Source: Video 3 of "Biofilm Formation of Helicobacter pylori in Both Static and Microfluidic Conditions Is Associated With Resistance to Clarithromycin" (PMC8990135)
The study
The authors compare how clinical strains of the bacterium H. pylori with different antibiotic resistance profiles form biofilm, first in static plates, then under flow in the Bioflux microfluidic system.

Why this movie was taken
It belongs to the setting-up of the flow method, where flow speed and incubation length (24, 48 or 72 h) were tested. It shows part of a microcapillary in what appears to be unstained transmitted light, greyscale, in a single panel. Most likely BHI broth with 2% fetal calf serum and bacteria (about 10^8 CFU/mL loaded) flows continuously from inlet to outlet at 37°C in microaerophilic conditions, probably at 0.1 dyne/cm2 (0.15 and 0.2 were also tested). The strain is not stated; it is probably one of six clinical strains chosen for flow experiments. Flow direction on screen, frame interval, total duration and scale are not given.

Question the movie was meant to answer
How does bacterial material in the microcapillary change over time under flow, and what incubation length suits the measurements?

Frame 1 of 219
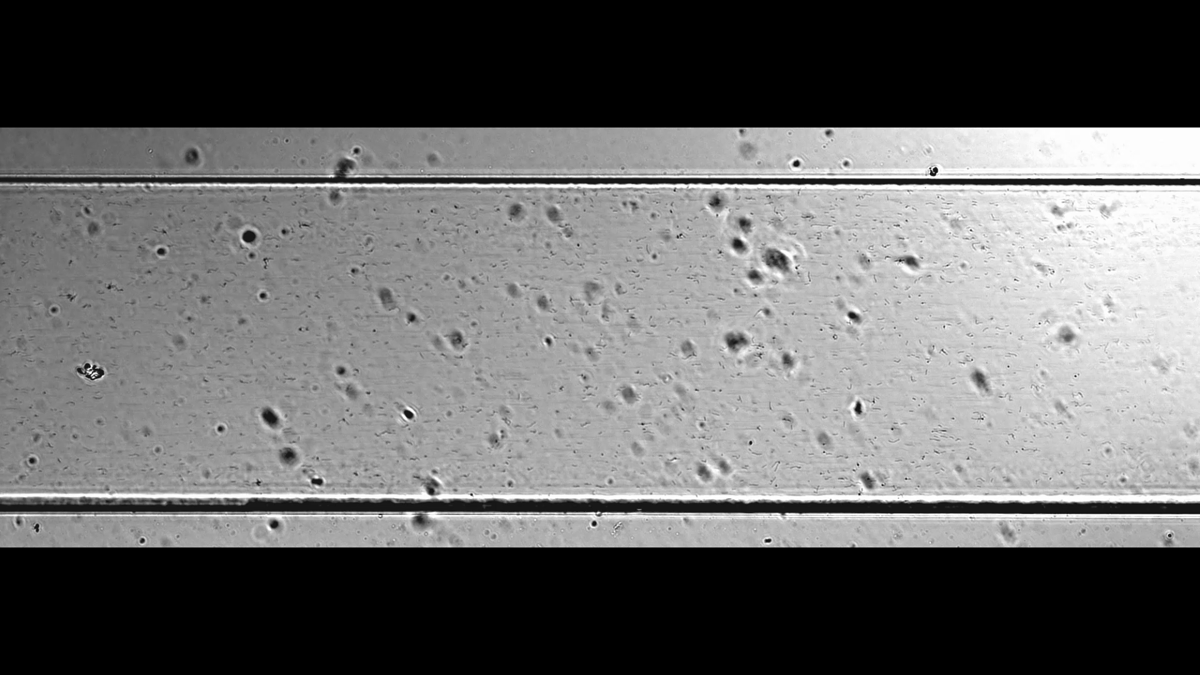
Helicobacter pylori is colonising the floor of a microcapillary as scattered single cells and small groups, the sparse stage from which a biofilm could grow. The close-up resolves many short, thin rods, some curved or bent as expected for this spiral bacterium, spaced apart with bare surface between them. Many lie roughly along the channel, which probably reflects drag from the broth, and faint streaks in the same direction may be unattached cells carried past during the exposure. One still frame cannot prove which cells are attached.

In H. pylori generally, flagella bring cells to a surface, outer-membrane adhesins help hold them, and attached cells then divide and secrete a matrix of proteins, polysaccharides and extracellular DNA. Flow supplies nutrients and new cells but also shears away weakly held ones, so accumulation depends on attachment and growth outpacing loss. The experiment asks how that balance develops and how long it takes to give measurable biofilm.

At present there is no continuous layer and no obvious matrix-bound mass. The larger dark clumps could be bacterial aggregates, but similar blurred bodies lie beyond the channel walls, so at least some are out-of-plane debris and should not be counted as biofilm.

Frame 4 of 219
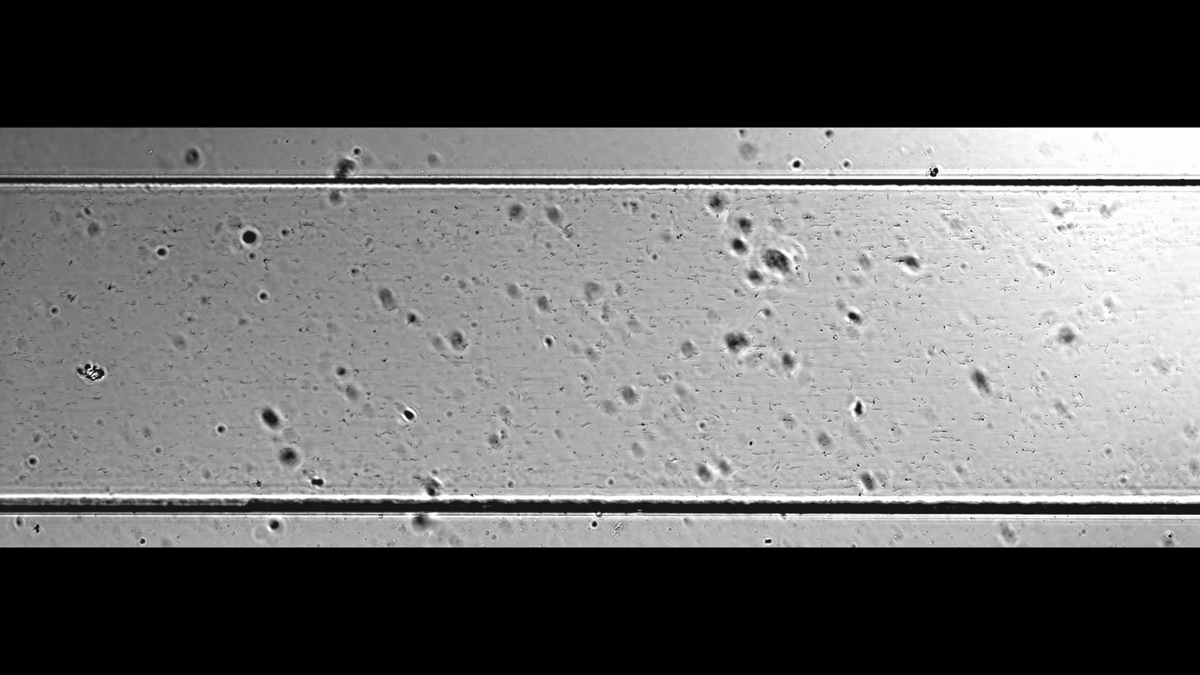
Most of the H. pylori rods are holding fast to the channel surface. In the close-up, the same bent cells, paired rods and small groups keep their positions and angles. This largely settles the question left open at frame 1: free cells should have drifted or tumbled if the broth is flowing, so these are probably held by adhesins or other surface contacts, though how firmly is unknown.

The faint streaks along the channel do not keep a fixed pattern, which supports the idea that unattached cells or particles are being carried past. A few small spots differ between the two moments, including one near a large clump that changes from dot-like to a short, slanted rod. That could be a cell pivoting on one attached pole, or one cell replacing another.

Neither cell density nor clump size has visibly grown, so attachment persists without measurable biofilm accumulation yet.

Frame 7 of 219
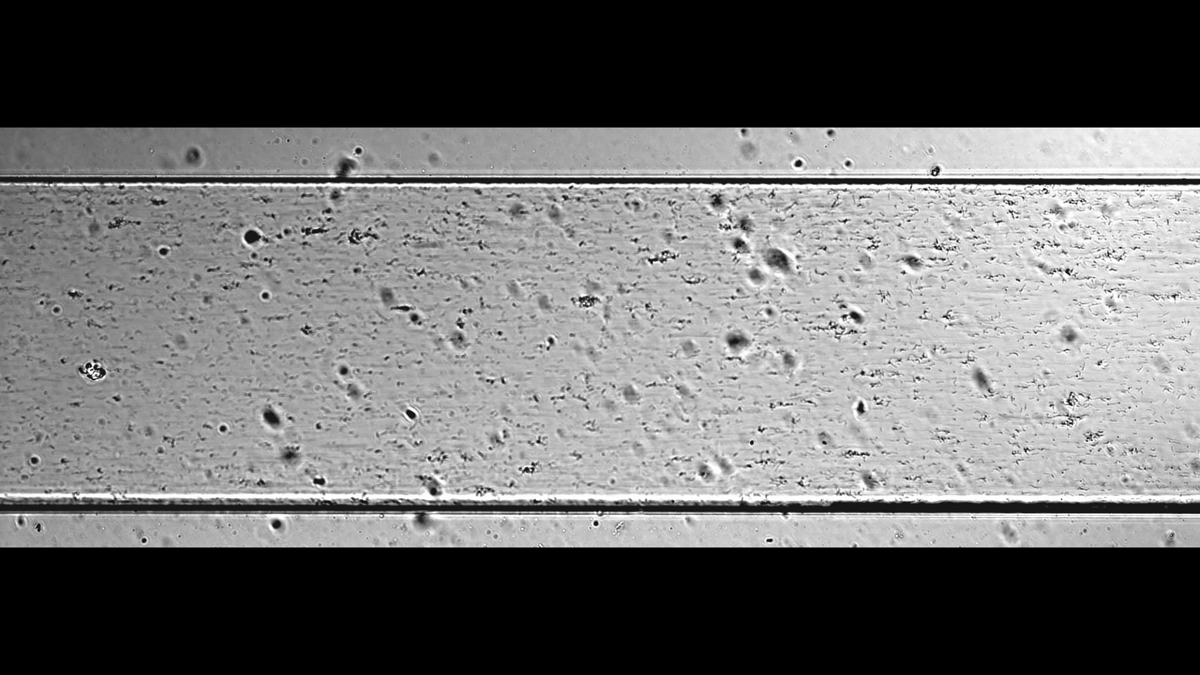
H. pylori has shifted from scattered attachment to clustering: many more rods now sit on the channel surface, and irregular microcolonies of touching cells occupy places that were bare or held only a few cells. Sharper focus may exaggerate cell contrast, but it would not create these groups.

Most clusters are drawn out along the channel, some as short chains. Probably attached cells snag others from the passing broth, and drag lays the newcomers alongside or downstream; division of attached cells could add to them. The persistent streaks fit a continuing supply of suspended cells. With the frame interval unknown, capture and growth cannot be separated, though the jump after almost no change makes capture, or a gap in recording, plausible.

The large blurred bodies have kept their places and roughly their sizes, strengthening the view that most are debris rather than growing biofilm. Bare surface still separates the clusters, and any matrix holding them together is not visible.

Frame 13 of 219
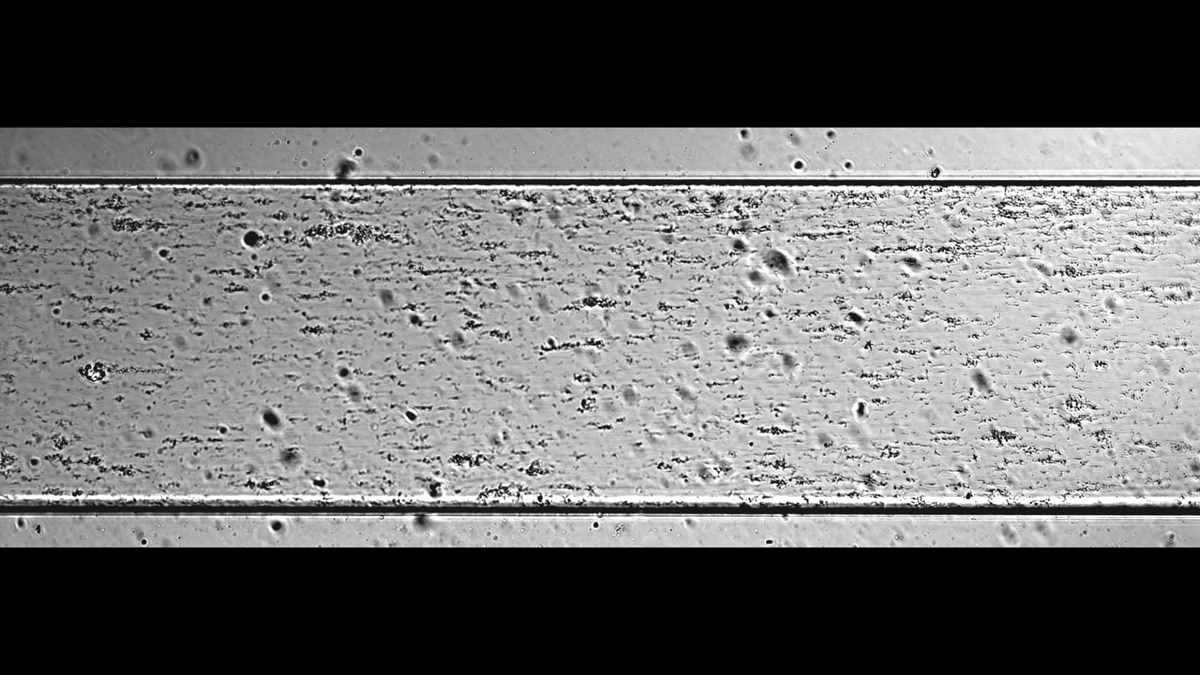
H. pylori is building its existing clusters into elongated microcolonies, so gain now clearly exceeds loss. Several groups have lengthened and thickened in place, and new ones line the lower side wall. The larger increase came early in the interval, with thickening and infilling afterwards.

A fixed refractile body near the left end now trails a row of cells on its right side only. This suggests left-to-right flow, with cells caught in the sheltered wake, and supports capture as a major contributor; division may also add cells. Clusters are denser toward the side walls than along much of the midline, as expected if shear is weaker there.

Accumulation is not one-way: a few small groups, including one beside a dark body left of centre, have thinned or vanished, so probably detached. More cells in clusters look dot-like, perhaps upright rods or coccoid forms, though focus could contribute. Bare surface persists, so this is a patchy early biofilm at most.

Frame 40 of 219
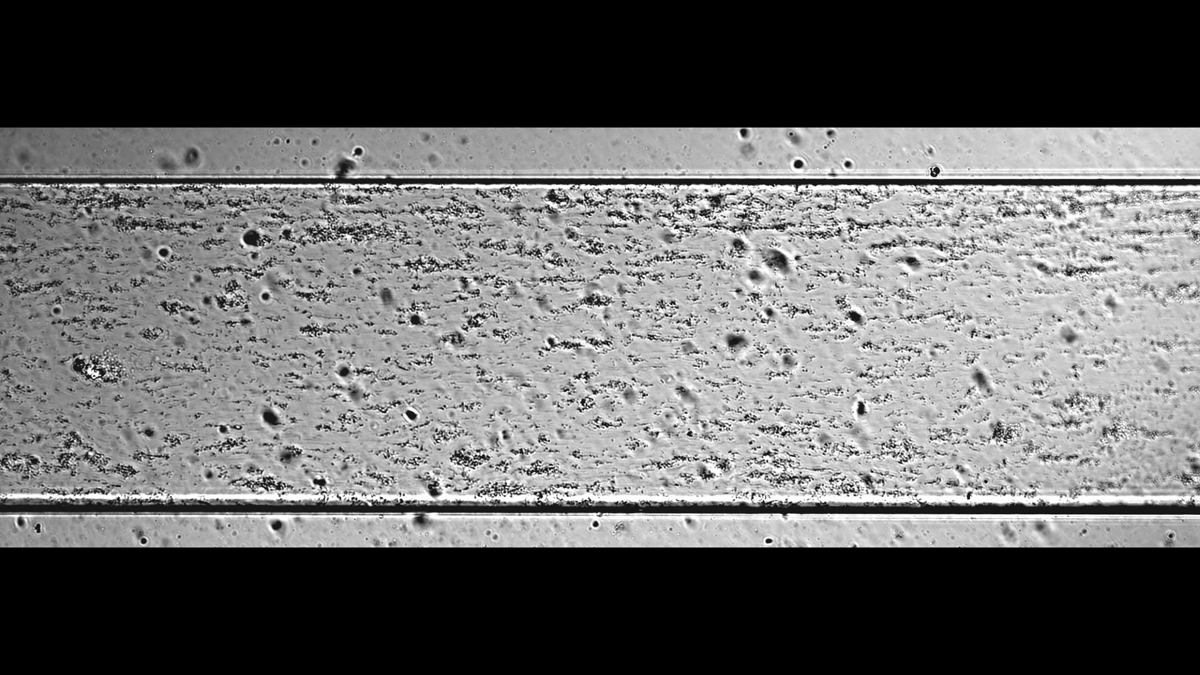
H. pylori is broadening its established microcolonies more than covering new surface. Thin chains have become wider, grainy patches, especially near both side walls, while the midline keeps many gaps. Most of the gain came in the first third or so of the interval; later changes are slower and mainly rearrange or compact existing groups. Probably attached cells keep catching passing ones while division fills the clusters, though the images cannot separate these.

The refractile body near the left end has become a larger clump, with new dark material on its left side. If flow runs left to right, this is upstream, so cells would also be captured head-on; the wake-based flow direction I inferred earlier is therefore less secure.

More cells look like dots and fewer like distinct rods. Coccoid conversion is possible, but softening focus toward the right end and stacking of cells could produce the same look. No continuous biofilm or visible matrix has formed.

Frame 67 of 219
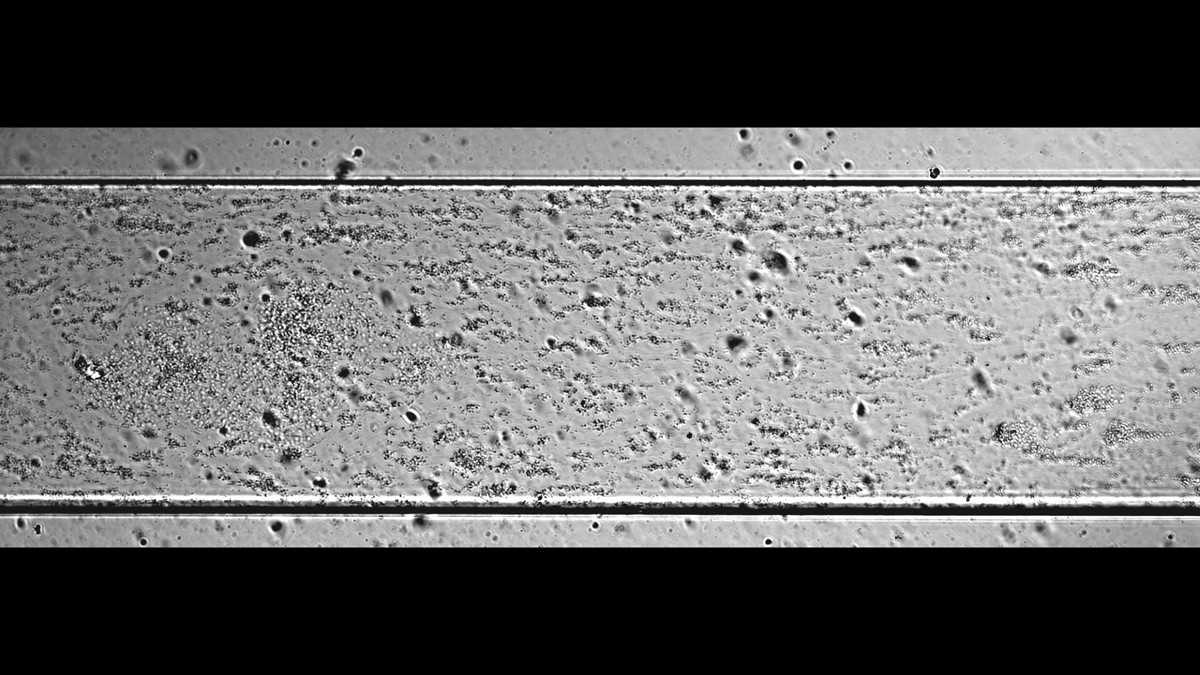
H. pylori is now building a broad, probably multilayered patch rather than only widening its chains. Bright granules first spread rightward from the refractile clump near the left end. A compact aggregate then appears abruptly over older microcolonies toward the upper wall, creeps right while loosening, and merges with this fan across the once sparse midline.

The sudden arrival is too abrupt for division in place, so a floating aggregate probably landed or a nearby microcolony detached and rolled up. The clump's dark cap and refractile core keep their place and size while the fan grows, so the fan is not simply the clump coming apart. More likely, cells from the broth settle in its sheltered wake, with division possible. Rightward-tapering groups near the right end add support for left-to-right flow, easing my doubt at frame 40.

The granules may be rods lying above the focal plane, upright rods or coccoid forms. The patch's creep suggests cells hold each other but grip the surface weakly. Elsewhere, chains have not thickened and some, mainly toward the upper wall, look sparser, so the patch adds biomass locally while the rest of the floor has stopped gaining.

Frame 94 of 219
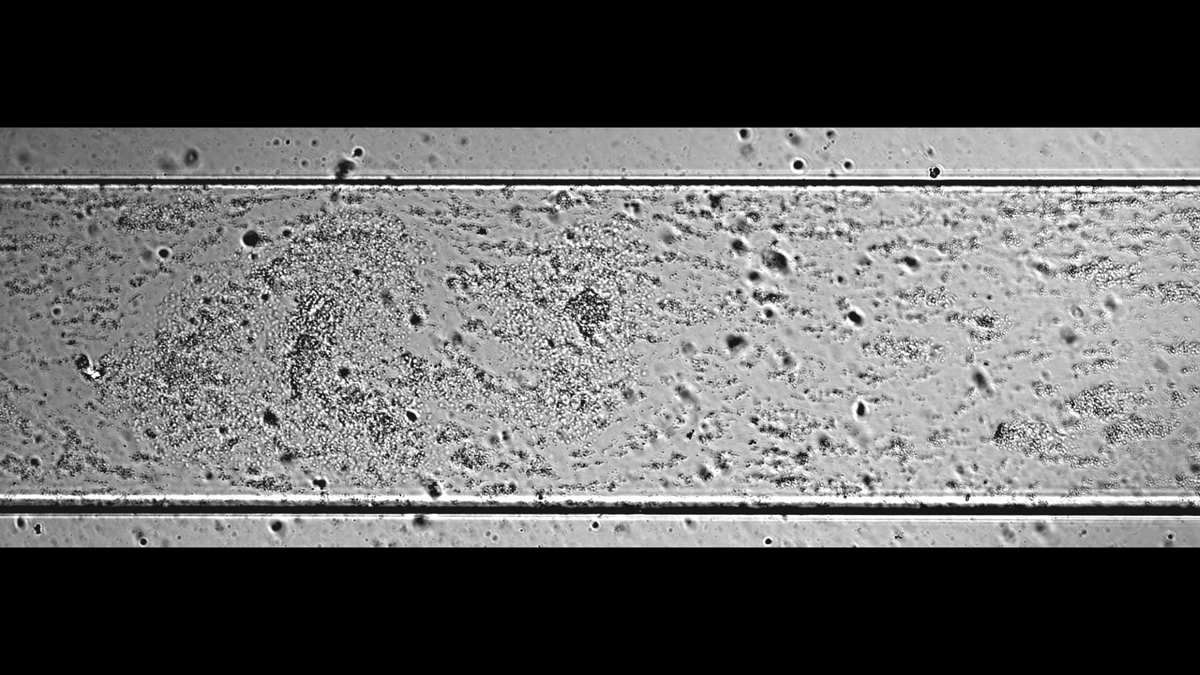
H. pylori is now accumulating mainly in two large, probably multilayered patches. The first slowly infills, then by the end widens from the midline almost to both side walls. A second begins when a compact aggregate appears abruptly farther along the channel. That clump shifts slightly rightward, then nearly stalls while granular cells collect, mostly on its left at first and then below it. This is upstream if flow runs left to right, so capture of passing cells or a trail left as the clump moved fits better than downstream shedding. Again, arrival or rearrangement explains the jump better than division alone.

Between the patches, small groups and streaks lie obliquely, and some groups disappear. Probably the patches divert broth around themselves, changing local shear. Nearby microcolonies by the lower wall keep their positions, so attachment strength appears uneven. Beyond the second patch, cover neither rises nor falls measurably, although individual clusters near the right end broaden. Gain is therefore confined to the patches, and such patchiness makes small-area measurements unreliable.

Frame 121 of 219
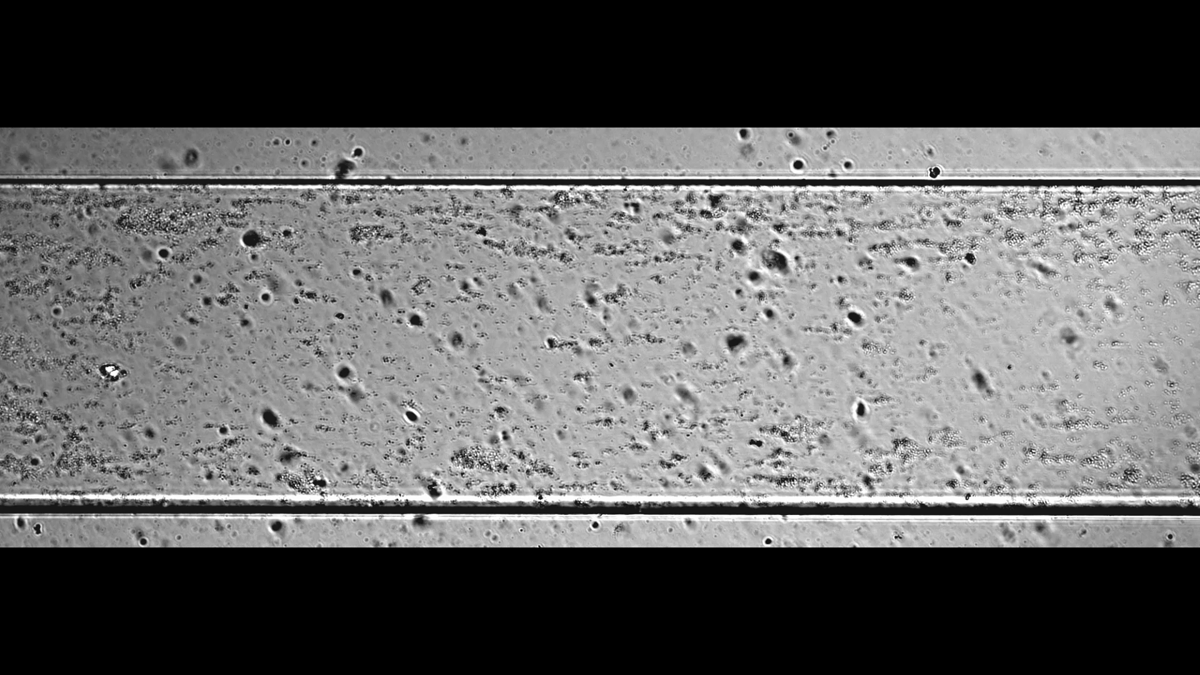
H. pylori has lost both large patches in an abrupt sloughing event early in the interval, between two successive exposures, reopening the midline down to scattered cells and short chains. Older microcolonies along the side walls survive, best at the upper wall, while several clusters toward the right end also disappear. Probably the patches' cells held each other better than the surface, so rising drag, a flow surge or a passing bubble tore them away. Such sudden, wholesale loss fits detachment better than gradual cell-by-cell dispersal. The refractile body shifts slightly right and loses its attached dark clump, consistent with a left-to-right push.

Afterwards, the cleared area does not refill. Clusters by the upper wall near the right end rearrange but do not gain area, and one compact particle lands beside them, so capture and growth roughly balance loss at best. A brief softening of focus does not explain the loss. My earlier reading of the patches as accumulating biofilm now looks too strong: much of that material was probably loosely anchored. Longer incubation therefore need not mean more biofilm.

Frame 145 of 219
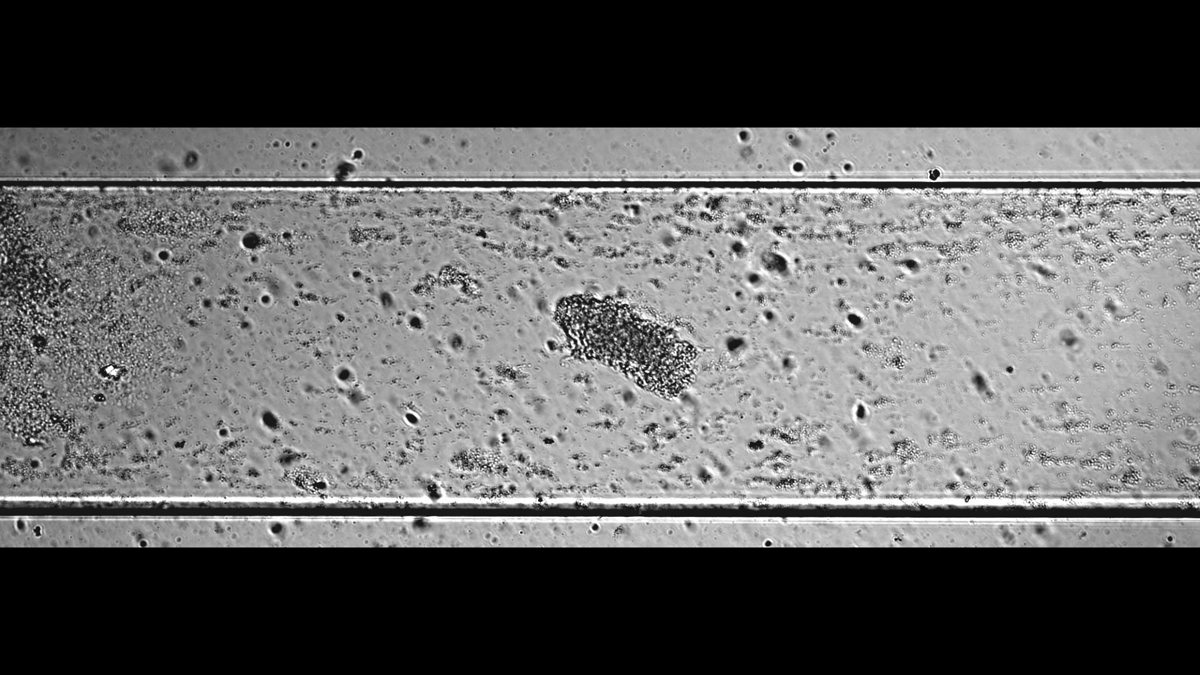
H. pylori is refilling the cleared channel, slowly at first and then in one abrupt step. For most of the interval, granular cells spread in from the left end around the refractile body, and a midline cluster lengthens rightward, consistent with local capture or division. A dark clump lands near the lower left, spreads irregularly, then is gone as a compact clump, so attachment remains reversible.

At the end, a large, sharp-edged aggregate appears mid-channel and a dense mass fills much of the left end, fringed by looser cells. Division could not build these so suddenly. They are probably pieces of biofilm torn loose upstream, if flow runs left to right, and the aggregate's intact edge suggests strong cohesion, perhaps through matrix. Whether it is anchored or passing cannot be told yet.

The midline groups that drop out of view in the same step lie where the aggregate now sits, so they may only be covered; neighbouring groups and side-wall microcolonies persist. Arrival in large pieces, rather than local growth, now dominates the gain in biomass.

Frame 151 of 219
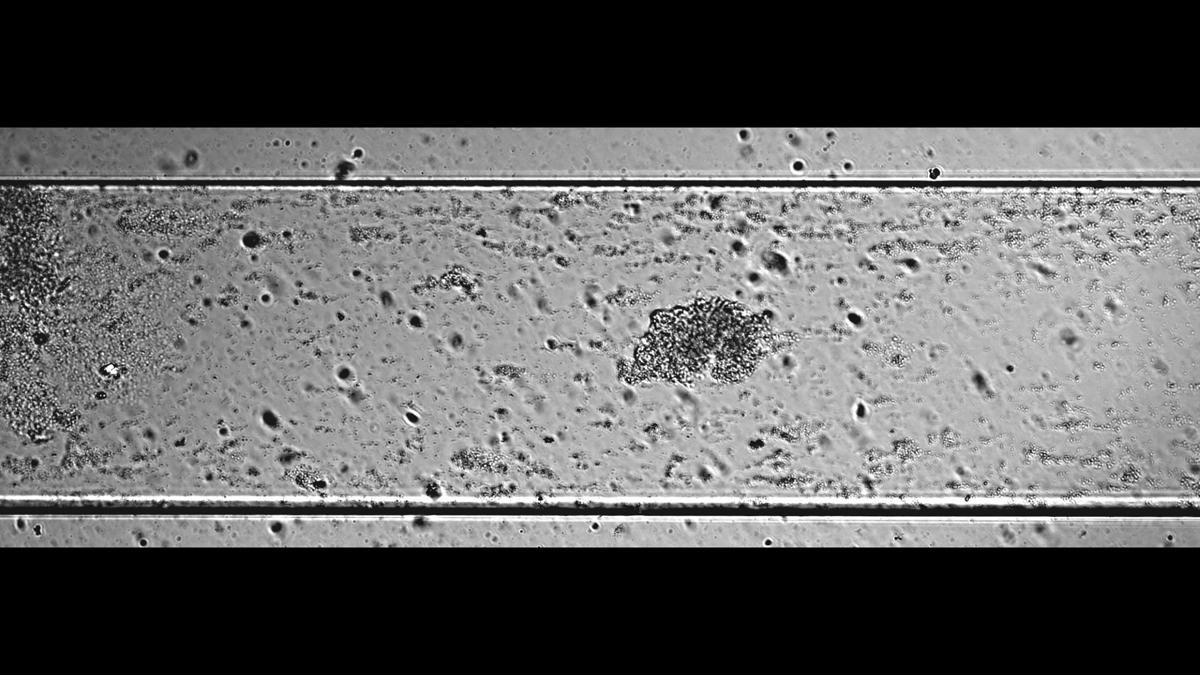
The large H. pylori aggregate behaves as a cohesive, weakly anchored piece of biofilm. It first moves rightward, turns and changes outline, then almost stops. This answers the question left at frame 145: it is neither firmly fixed nor simply passing, but probably drags or rolls along the surface until it catches again. That it stays in one piece suggests strong cell-to-cell cohesion, probably through matrix, while the notch in its lower edge shows that it can deform or fold.

As it moves off, a granular patch and a short chain on the midline come back into view in the places they held before the aggregate arrived. The aggregate therefore lay over them without stripping them away, which suggests that older attached cells grip the floor better than the aggregate does, or that it touched the floor at few points. The patch then shortens at its downstream end, while a thin fringe extends from the aggregate's right side, consistent with shedding or capture in its wake under left-to-right flow.

The dense mass at the left end reorganises slightly, then holds. Side-wall microcolonies barely change, so transport, rather than growth, dominates this interval.

